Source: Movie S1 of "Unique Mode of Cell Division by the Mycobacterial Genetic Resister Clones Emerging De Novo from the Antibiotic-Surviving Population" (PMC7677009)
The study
The authors expose liquid cultures of Mycobacterium smegmatis to rifampicin or moxifloxacin for up to 120 h, count colony-forming units every 6 h, and examine cells from the cultures by microscopy.

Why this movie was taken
It follows live cells from a culture kept for 90 h in rifampicin at 10 times the minimum bactericidal concentration (25 µg/ml). The strain is M. smegmatis mc2 155. The cells lie on an agarose pad made with spent medium from the 90 h rifampicin culture, at 37°C, with a well for adding rifampicin. There is a single panel in differential interference contrast (DIC, grey relief image) at ×100; there is no fluorescent marker, so DNA and internal walls are not labelled. Images were taken about every 10 min; the printed clock (h:min) runs from 00:00 to 07:54. Time zero is the start of filming, not the birth of the cell. Scale bar 5 µm.

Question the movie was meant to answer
What does a cell from this long-exposed culture do over several hours: does it change in length or shape, does it divide, and if so, when and where along its length?

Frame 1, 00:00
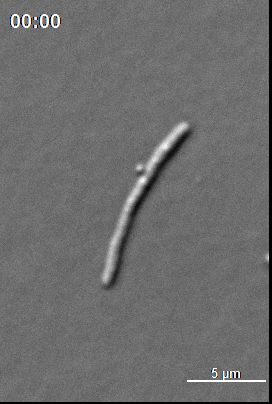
A single *Mycobacterium smegmatis* cell has survived structurally, and perhaps physiologically, after 90 h in rifampicin. It is a rod enclosed by a layered envelope of peptidoglycan, arabinogalactan and mycolic acids. Mycobacteria are known to insert new wall near their poles, usually faster at the old pole, rather than along the sidewall. FtsZ then directs a septum, often off-centre, and the daughters separate, commonly by an abrupt snap. Rifampicin binds the RNA polymerase β subunit and blocks transcription, so a susceptible cell should be unable to sustain growth. Growth here would point to resistance, for example through an rpoB mutation, to tolerance, or to weakened drug; the movie alone cannot separate these.

The cell is about 11 µm long, longer than the several micrometres typical of this species, with a fairly even width and a gentle bend. This suggests that elongation has outpaced division, although its birth and history are unseen. Its smooth relief and intact outline give no sign of lysis, but do not prove viability. No clear constriction is visible, and DIC cannot exclude internal septa or several chromosomes. A small round body touches the flank about a third of the way from one end; it could be a bud, a vesicle or attached debris. Coming frames should test for growth and division.

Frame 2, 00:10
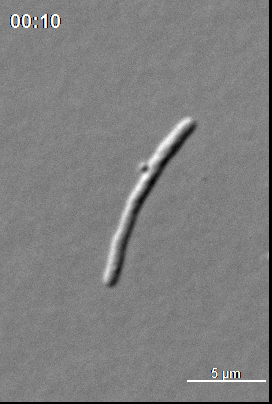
The cell keeps its rod shape and shows no division in these first 10 minutes, with at most a slight lengthening. Its end-to-end span rises from about 11.3 to 11.6 µm, but the focus also changed between frames, so this 2% difference is not yet proof of growth. If it is real, most of it lies between the small flank body and the nearer pole, while the distance to the far pole hardly changes. That would fit the unequal polar wall insertion known in mycobacteria, and would mean that precursor synthesis and turgor are still working despite the long rifampicin exposure.

No constriction, kink or loss of relief appears, so the envelope seems intact and any septum remains hidden. The flank body stays beside the same stretch of cell and does not enlarge, which suggests attachment rather than an active bud; its altered relief probably reflects focus. A sustained increase over the next frames would separate growth from focus error.

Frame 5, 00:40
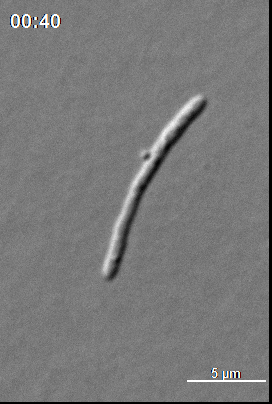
The cell is growing: it lengthens steadily by about 0.4 µm every 10 min, from roughly 11.6 to 12.8 µm, with no obvious change in width. This is too sustained for focus error, so the slight rise in the previous note was probably real. The rate, if exponential, implies a doubling time of roughly 3–4 h, close to that known for untreated *M. smegmatis*. It must therefore have turgor and wall precursors, and probably ongoing transcription, which favours resistance or ineffective drug over dormancy, though residual growth from existing proteins is not excluded.

Using the flank body as a landmark, the stretch toward the nearer pole gains about 0.8 µm and that toward the far pole about 0.4 µm. Unequal extension at both poles, rather than at one alone, would fit, although one landmark cannot place the new wall exactly. A faint shoulder between the body and nearer pole may be a surface undulation or an early septal site, but no constriction or separation has appeared.

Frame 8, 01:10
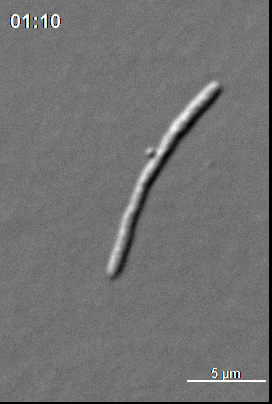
The cell keeps elongating, and growth is now strongly one-sided. It lengthens from about 12.8 to 13.8 µm, roughly 0.3 µm per 10 minutes, while its width stays about the same. Relative to the flank body, nearly all the gain (about 0.9 µm) lies toward the nearer pole, against only about 0.1 µm toward the far pole. This strengthens the case for unequal polar growth over uniform sidewall insertion, provided the body stays fixed to the wall. The faster pole is probably the old one, though its age is unseen.

This interval alone implies a doubling time near 5 h, so the earlier 3–4 h estimate looks somewhat fast. Growth is still steady, so wall synthesis and turgor persist, without revealing how the cell escapes rifampicin.

The shoulder on the faster-growing side persists, with a slight bend there and a gentler one beyond the body. Neither is a clear constriction. In other work, *M. smegmatis* divides at troughs in its wavy surface, so these sites merit watching, but no division is visible.

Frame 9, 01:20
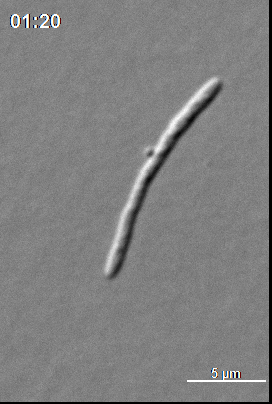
The cell continues to elongate, adding about 0.3 µm in 10 minutes, so the wall-building machinery and turgor are still working at the pace of the last half hour. Measured from the flank body, most of the gain (about 0.2 µm) again lies toward the nearer pole. The far pole swings slightly sideways with little gain in distance, probably a small shift in bending on the agarose. This single step is close to measurement error, but it agrees with the earlier bias toward one pole.

The surface relief dips slightly more clearly across the cell beside the flank body, while the shoulder on the faster-growing side persists. The dip could be a wave trough or an early septal site, but the body's own relief and a small focus change could also produce it. The outline stays continuous, with no kink or separation, so division is not yet visible.

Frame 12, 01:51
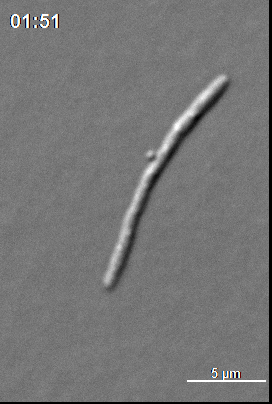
The cell keeps elongating, but this time both ends contribute. It gains about 1 µm end to end in 31 minutes (roughly 14.3 to 15.3 µm), with about 0.5 µm on each side of the flank body. The strong one-sidedness at 01:10 therefore did not persist; either the second pole has become more active, or the earlier split partly reflected measurement error. The doubling time is again near 5 h, so wall synthesis has not slowed.

The shoulder stays about 2.5 µm from the flank body while the stretch between shoulder and nearer pole lengthens. The wall between these two landmarks is thus barely expanding, which supports insertion near the pole rather than along the sidewall.

The cell surface at the shoulder has become more sharply stepped, perhaps marking a wave trough or an early septum, although focus also changed. The dip beside the body has not clearly deepened, and the cell shows no constriction through its outline, so division remains unproven.

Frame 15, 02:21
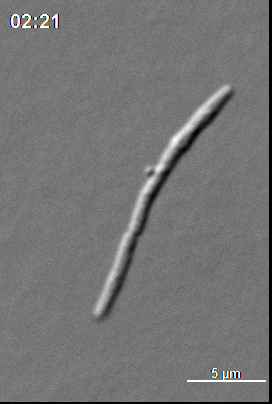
The cell is still elongating, perhaps a little faster: it gains about 1.4 µm end to end in 30 minutes (roughly 15.3 to 16.7 µm), for a doubling time near 4 h. About 0.9 µm of this lies between the flank body and the far pole, against 0.5 µm toward the nearer pole. The earlier suggestion that the nearer pole is the faster, old pole therefore looks unsafe. The shoulder remains about 2.6 µm from the body, so the wall between them is still not visibly expanding, as polar growth predicts.

The shoulder has become a more marked step on both flanks. The far arm now shows a second small step, about one third of the cell length from its pole, although it is clear only in the latest frame. Such spaced sites could be wave troughs or early septa, perhaps in a cell carrying several chromosomes, which DIC cannot show. The outline remains continuous, so elongation is still outrunning division.

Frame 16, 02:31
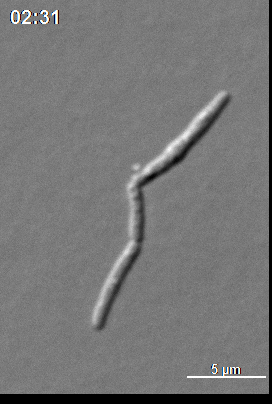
The long cell has probably begun dividing at two sites, and a third may be starting to give: within 10 minutes it has folded sharply just beyond the flank body and again where the second small step lay, about a third of the way from the far pole. Such abrupt hinging is how mycobacteria usually separate: septa are built first, then the outer wall, stressed by turgor and weakened by hydrolases such as RipA, tears on one side. Buckling against the agarose could also bend a growing rod, but a sharp fold at a pre-existing step favours division.

The pieces are about 8.3, 3.8 and 5.8 µm long and still touch at their hinges, so septation must have preceded the folding if these are divisions, though DIC does not show it. This makes the "single cell" of earlier notes probably several compartments. The shoulder, the most marked site before, has no sharp fold, but the rod's gentle bend there has reversed, a change of about 20°. The wall at the shoulder may therefore have begun to yield together with the other two sites. Contour length still rises slightly, so growth continues.

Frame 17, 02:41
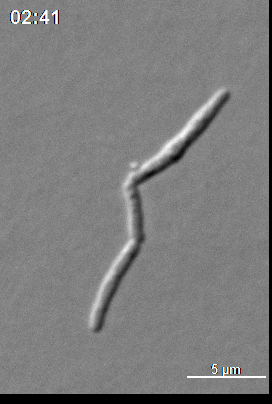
The two folds have lasted and deepened, by roughly 5–10° each, so they are not a passing shift on the agarose. This fits V-snapping division, in which a sudden first tear leaves the daughters joined by the remaining outer wall. The three pieces stay in contact at their hinges, with no gap, so complete separation is still not shown. Buckling of one growing rod is less likely but not ruled out, because septa are invisible here.

Growth continues mainly in the end pieces: the far one lengthens by about 0.4 µm and the long one by perhaps 0.2 µm, while the middle piece stays near 3.7 µm. If the middle piece is a daughter, both its poles are new, and new mycobacterial poles are known to lag before extending (PMC6978421); 10 minutes is too short to confirm this.

The shoulder on the long piece bulges more on one flank, and its reversed bend deepens slightly, to about 15°. It has not yet folded sharply, but it remains the likely site of the next separation.

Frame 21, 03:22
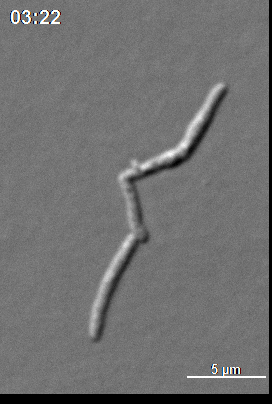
The long piece has now probably divided too. Between 02:41 and 02:51 it folds sharply at the shoulder, its bend rising from about 20° to 40°, then holds that angle. This is the third abrupt fold at a site marked in advance, which strengthens V-snapping over buckling. The chain would thus hold four cells, about 5, 4, 4 and 7 µm long, from closely timed divisions at several sites rather than one central split. A filament with several chromosomes could divide this way, but DNA is not seen.

At the hinge nearest the far pole, the middle cell's rounded end now projects sideways past its neighbour, as expected of a separating new pole; the cells still touch. The far cell gains about 0.7 µm in 41 minutes (doubling time about 4 h), whereas the opposite end cell barely lengthens, so growth is unequal among the probable daughters. The middle cell looks beaded and lower in relief, but its orientation affects DIC contrast, so its health is uncertain.

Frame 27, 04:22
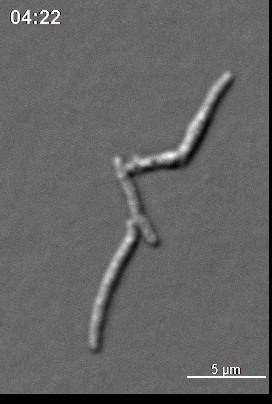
The middle cell is now growing from both of its new poles, which confirms division at its two hinges. Its lower-relief ends slide out past the neighbours: the one toward the far cell extends steadily from 03:32, and the opposite one emerges clearly by about 04:02. A buckled single rod could not form these free ends, although the cells still touch. The cell lengthens from about 4.2 to about 6 µm while the stretch between its two contacts does not expand, so the growth is at the tips rather than sliding. It was thus healthy despite its low relief, and any lag of its new poles was under about an hour.

The far cell gains nearly 2 µm, about half of it in a short tip that now curves past the middle cell at their contact: its own new pole is also extending. The opposite end cell gains about 1 µm, so that one has resumed growth. The cell bearing the flank body stays near 4 µm and looks more beaded; it may be delayed or stressed. Its shoulder hinge keeps about the same angle, with no free ends, so that division remains probable.

Total length has doubled since filming began, making growth on pre-existing proteins alone unlikely and ongoing transcription probable.

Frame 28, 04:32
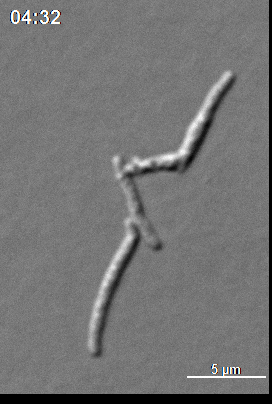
The chain's last ambiguous junction, the shoulder hinge, now looks more like a true division site. A small, low-relief tip has appeared on its outer side, interrupting the continuous outline seen 10 minutes ago, while the fold stays near 45°. It is probably a new pole slipping past its neighbour, like those that opened at the other two hinges. It could belong to either the opposite end cell or the cell bearing the flank body, and one frame cannot yet exclude a focus effect. The two cells still touch.

The far cell adds about 0.4 µm, mostly at its outer, pre-existing pole. The middle cell gains roughly 0.3 µm, more at the tip beside the far cell than at its other tip, so its two new poles may be extending unequally, though this difference is near measurement error. The flank-body cell stays beaded, with no clear lengthening, but its continuous outline gives no sign of lysis.

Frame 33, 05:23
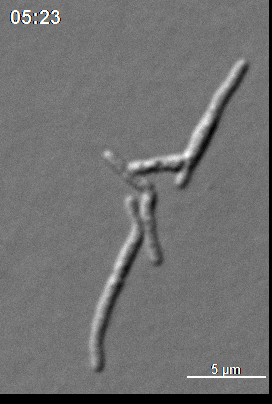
The middle cell has divided again, the first second-generation division in this chain. Having grown to about 7.5 µm, it splits near its middle within the last 10 minutes, between 05:13 and 05:23. Its daughters, roughly 3.5 and 4.5 µm long, swing apart by about 45° and seem to touch only at the new ends, as in V-snapping. About 2 h 50 min passed since its own hinges opened, so its cycle is fairly fast. One daughter regains relief as it turns, so the parent's flat look was mainly an orientation effect of DIC.

The tip at the shoulder hinge lengthens steadily to over 1 µm in line with the opposite end cell, settling that it is that cell's new pole and that this site was a true division. That cell and the far cell each gain about 2 µm, shared between new and outer poles. The far cell, between 11 and 12 µm, shows midregion notches, the clearest already crossing the cell, perhaps future septal sites.

The flank-body cell stays near 3.8 µm, beaded but unlysed, probably arrested or delayed. Its flank body is no longer distinct, perhaps dislodged, which would suit attached debris.

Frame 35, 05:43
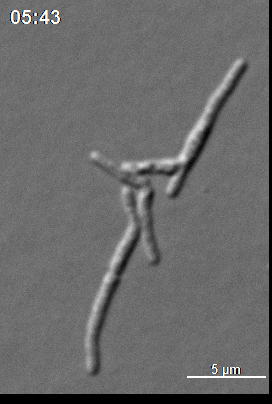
The far cell is probably preparing its own division while it continues to grow. One of the faint midregion notches has sharpened by 05:33 into a narrow groove across the cell and remains at 05:43, slightly nearer the new pole and splitting about 12 µm into roughly 5.5 and 6.5 µm. This probably marks a septum beneath the wall, but the cell has not hinged and DIC cannot show the septum.

The cells at both ends of the chain now extend mainly from poles made at the first divisions: these gain about 0.5 µm each in 20 minutes, against 0.1–0.3 µm in the rest of each cell. The far cell's growth has thus shifted from the outer-pole bias at 04:32, as expected if its new pole matured later.

The second-generation daughters stay together at their junction; the one beside the flank-body cell gains about 0.5 µm at its free, older pole, its sister little. The flank-body cell may have lengthened by 0.2 µm, near error, so "arrested" is less secure than "slow".

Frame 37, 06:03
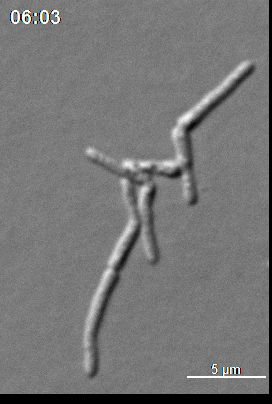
The cell at the end of the chain opposite the far cell has divided, the second second-generation division seen. Having grown to about 10 µm, it is still straight at 05:53 but folded by roughly 60° at 06:03, with daughters of about 5.5 and 5 µm touching at the hinge. Both arms swing, the inner one pivoting where it meets the flank-body cell, as V-snapping from an already built septum predicts. The site lies slightly nearer the pole formed at the shoulder, and only a subtle step marked it beforehand. This cycle lasted about 3 h 10 min from the sharp shoulder fold, against about 2 h 50 min for the middle cell.

The far cell, whose groove looked more advanced, has not snapped. A visible groove therefore does not predict which cell separates first; septum maturation, wall hydrolysis or mechanical stress may set the timing. It has reached about 13 µm. The flank-body cell stays near 3.7 µm, beaded and intact, so the hint of slow growth is not supported; the chain now holds six probable cells.

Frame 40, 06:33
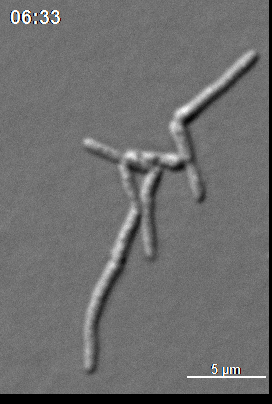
The colony grows without any new division in this half hour. The far cell gains roughly 0.8 µm, mainly on its new-pole side, and reaches about 14 µm. Its groove persists with at most a slight kink, an hour after it sharpened, so outer-wall rupture, not groove formation, may be the slow step. A hidden septum could already separate two compartments.

The latest V-snap has opened further, its fold deepening from about 60° to 70°, and its daughters each gain perhaps 0.2–0.3 µm. That is slow for their size, consistent with the lag known for new mycobacterial poles, though near measurement error.

The middle cell's daughter beside the far cell lengthens from about 5 to nearly 6 µm. Its new pole advances and curves against the flank-body cell, so this new pole is probably growing, while its sister is packed more closely there; pushing between cells probably helps rearrange them. The flank-body cell, still near 4 µm and beaded, remains intact but shows no clear growth.

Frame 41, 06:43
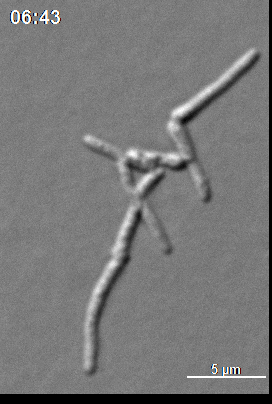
The middle cell's daughter beside the far cell has folded sharply, probably by another V-snap. Within 10 minutes its two halves each swing about 25° in opposite senses, taking its bend from roughly 25° to 75°, while its contour stays near 6 µm. Stored mechanical stress, not growth in this interval, therefore drives the movement. The far cell's own bend, which touches the fold, keeps its angle, and its new pole still lies against the flank-body cell. The X at the crossing is thus best read as two bent cells meeting, not as straight rods that have changed places.

The fold comes only about 1 h 20 min after this daughter's birth, against cycles near 3 h, so a septum was probably already in place or forming when the daughter was born. Forced bending against the far cell is the alternative; a seventh cell is probable, not established.

The far cell's groove has also begun to open: a rounded tip steps out on one flank and the kink there deepens to about 15°. This is the first sign that its daughters are parting. The end pair's fold deepens by perhaps 5°; the flank-body cell remains beaded, intact and without clear growth.

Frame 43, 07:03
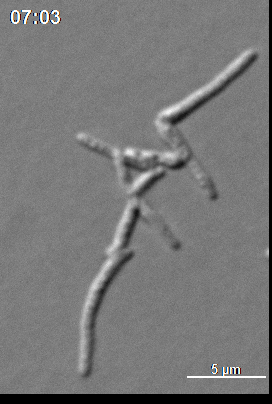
The far cell has now divided: the step at the old groove widens at 06:53, and by 07:03 the two daughters' new poles project past each other on opposite flanks. They bend by less than 20° and still touch, so this is a gradual side-slip with probable growth from the new poles, unlike the abrupt folds elsewhere. From a clear groove to the first step took about 70–80 minutes. The daughters are roughly 9 and 7 µm, the shorter one including the bent arm that reaches the flank-body cell.

The folded daughter of the middle cell opens further, to about 95°. A single intact rod would hardly keep folding this far, so a true division is now more likely than forced bending, and the chain holds eight probable cells, seven if that fold is not a division.

The end pair's fold deepens to about 90°, and its outer daughter gains some 0.6 µm, so any lag after birth has ended. Its sister and the lower half of the folded pair lose relief as they rotate, mainly an orientation effect in DIC, not lysis. The flank-body cell remains beaded and intact, with no clear growth.

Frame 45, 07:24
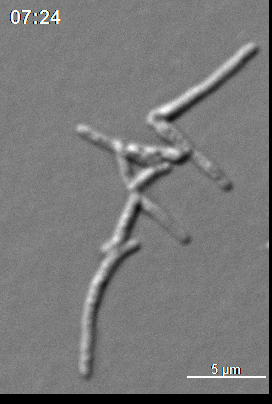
The far cell's two daughters are now growing from the poles made at their division, so the parting at the old groove was a true separation and not just a side-slip. The longer daughter gains about 0.8 µm in 21 minutes. Most of this is at its new pole, which slides further past its sister while its outer end hardly moves. The sister's new pole advances less, perhaps 0.3 µm. Growth so soon after the poles appeared suggests that the septum was complete well before, with new-pole machinery already assembled.

At the opposite end, both daughters lengthen by about 0.6 µm. The inner one gains mainly on the side away from the hinge, at its older pole, consistent with a lag at the newest pole. It also pivots where it meets the flank-body cell, deepening the fold from about 90° to 105°, probably as growth pushes the crowded cells.

The two halves of the folded middle-cell daughter lengthen too, the lower by about 0.5 µm and the upper at least as much, and their fold opens to nearly 110°, as expected of two separate cells. The flank-body cell remains beaded and intact, with no clear growth. No new division appears.

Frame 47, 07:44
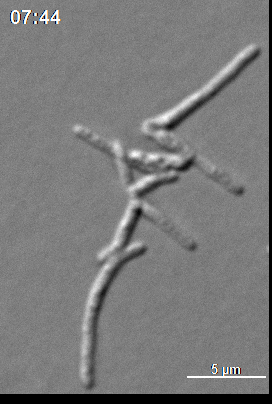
The end pair is now growing at the pole made by its V-snap, so the lag there has probably ended. The outer daughter lengthens from about 7.9 to 8.7 µm while its outer end hardly moves. A rounded tip, probably its own new pole, projects past the hinge about 1 h 40 min after the fold, which supports a true division. The sister gains about 0.4 µm and the fold deepens by some 5–10°, the cells pivoting as they push on their neighbours.

Both far-cell daughters also extend from their newest poles, by about 0.3–0.5 µm each, and slide further past one another. The two halves of the folded middle-cell daughter gain roughly 0.2–0.4 µm each and their fold reaches about 120°, too much for one unbroken rod, so they are very probably two cells. The flank-body cell remains beaded and intact, near 4.2 µm, a non-growing exception.

No new division appears. Summed cell length is roughly four and a half times the starting length, a mean doubling time near 3.5 h. Such sustained growth points to working transcription, but cannot distinguish resistance from weakened drug.

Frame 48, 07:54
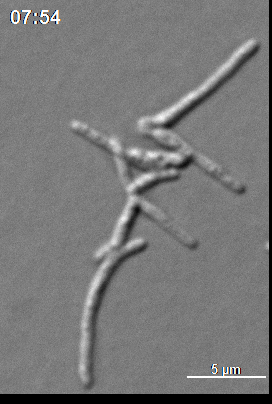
The colony is still growing when filming stops, with no new division in these last 10 minutes. The end pair's outer daughter lengthens from about 8.7 to 9.0 µm, its rounded tip reaching slightly further past the hinge, which supports the idea that the pole made by its V-snap is active. Its sister gains perhaps 0.2 µm and both far-cell daughters creep further past each other, steps close to measurement error but in line with the earlier trend. The flank-body cell stays near 4.2 µm, beaded and unlysed, so one lineage has fallen behind while its relatives proliferate.

Over nearly 8 h, one long rod thus elongated mainly at its poles, divided at three sites within about 30 minutes, and yielded probably eight cells after further divisions: seven if the sharply folded middle-cell daughter is counted as one. This resembles a multi-compartment filament catching up on delayed division. Its probable ongoing transcription fits resistance, but without genotype or drug measurements, tolerance or weakened rifampicin remains possible.

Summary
Mycobacterial rods elongate by adding wall near their poles, build internal septa, then separate, often by a sudden V-snap when the outer wall tears. Here a rod about 11 µm long, from a culture kept 90 h in rifampicin, grew to nearly 17 µm by 02:21. Little expansion occurred between its flank body and shoulder, which fits polar growth. By 02:31 it folded at two sites and began to bend at a third, the shoulder, which folded sharply by 02:51. By 04:22 the middle cell had extended free ends past its neighbours, and the shoulder's new pole was clear by 05:23, so the folds were divisions rather than buckling. Four cells resulted. The middle cell divided at 05:13–05:23, an end cell at 05:53–06:03, and one middle-cell daughter probably at 06:33–06:43. The far cell's groove, sharp by 05:33, began to step apart at 06:43 and showed two exposed poles by 07:03. The flank-body cell neither clearly grew nor divided. By 07:54 summed length had increased about four and a half times, with probably eight cells. This implies working wall synthesis and probably transcription.

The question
The movie answers this clearly for this cell, but only partly for septum timing and for the culture. The cell first lengthens by about half without clear change in width (00:00–02:21). It then divides at three sites, roughly a quarter, just under half and two-thirds of the way along from the end nearer the flank body (02:31 to 02:51). Later frames (04:22, 05:23) show the new poles. Three progeny divide again, near their middles, after about 2 h 50 min, 3 h 10 min and 4 h 10 min; one does not. A middle-cell daughter probably divides again only 1 h 20 min after birth: its fold opens from 75° to 120° while both halves lengthen. DIC hides when septa formed. One cell cannot show how common this is or distinguish resistance, tolerance and weakened drug; in other work, some mycobacteria grow in rifampicin after raising rpoB expression (PMC6181997). The study's movies from 2× MBC rifampicin and from moxifloxacin cultures also show long rods folding at several sites, so the pattern is not unique to this cell.

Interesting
1. Three closely timed separations, and a daughter that probably divides again within 1 h 20 min, suggest a filament with several chromosomes, perhaps already compartmentalised. This is moderately likely. Labelling DNA and FtsZ or Wag31, with a membrane dye, would show whether chromosomes and septa precede the folds. Sequencing *rpoB* and measuring MIC in the progeny would test resistance.

2. The flank-body cell stays near 4 µm, beaded and unlysed, while its relatives grow. The lack of growth is well supported; its cause is not. The middle cell also had two newly made poles yet grew within about an hour, although new poles of *M. smegmatis* lag 2.9 h on average in other work (PMC6978421), so pole age alone is a poor explanation. Missing DNA, damage or dormancy are possible. DNA and membrane-potential dyes, a transcription reporter and longer filming could separate them.

3. The far cell's groove lasts about 70–80 minutes before its poles slip apart with a bend under 20°, whereas the end cell snaps by about 60° with little warning. Wall hydrolysis or mechanical constraint may set the mode of separation. This is a tentative guess from few events. Tagged RipA, wall labelling and altered agarose stiffness across many divisions would test it.

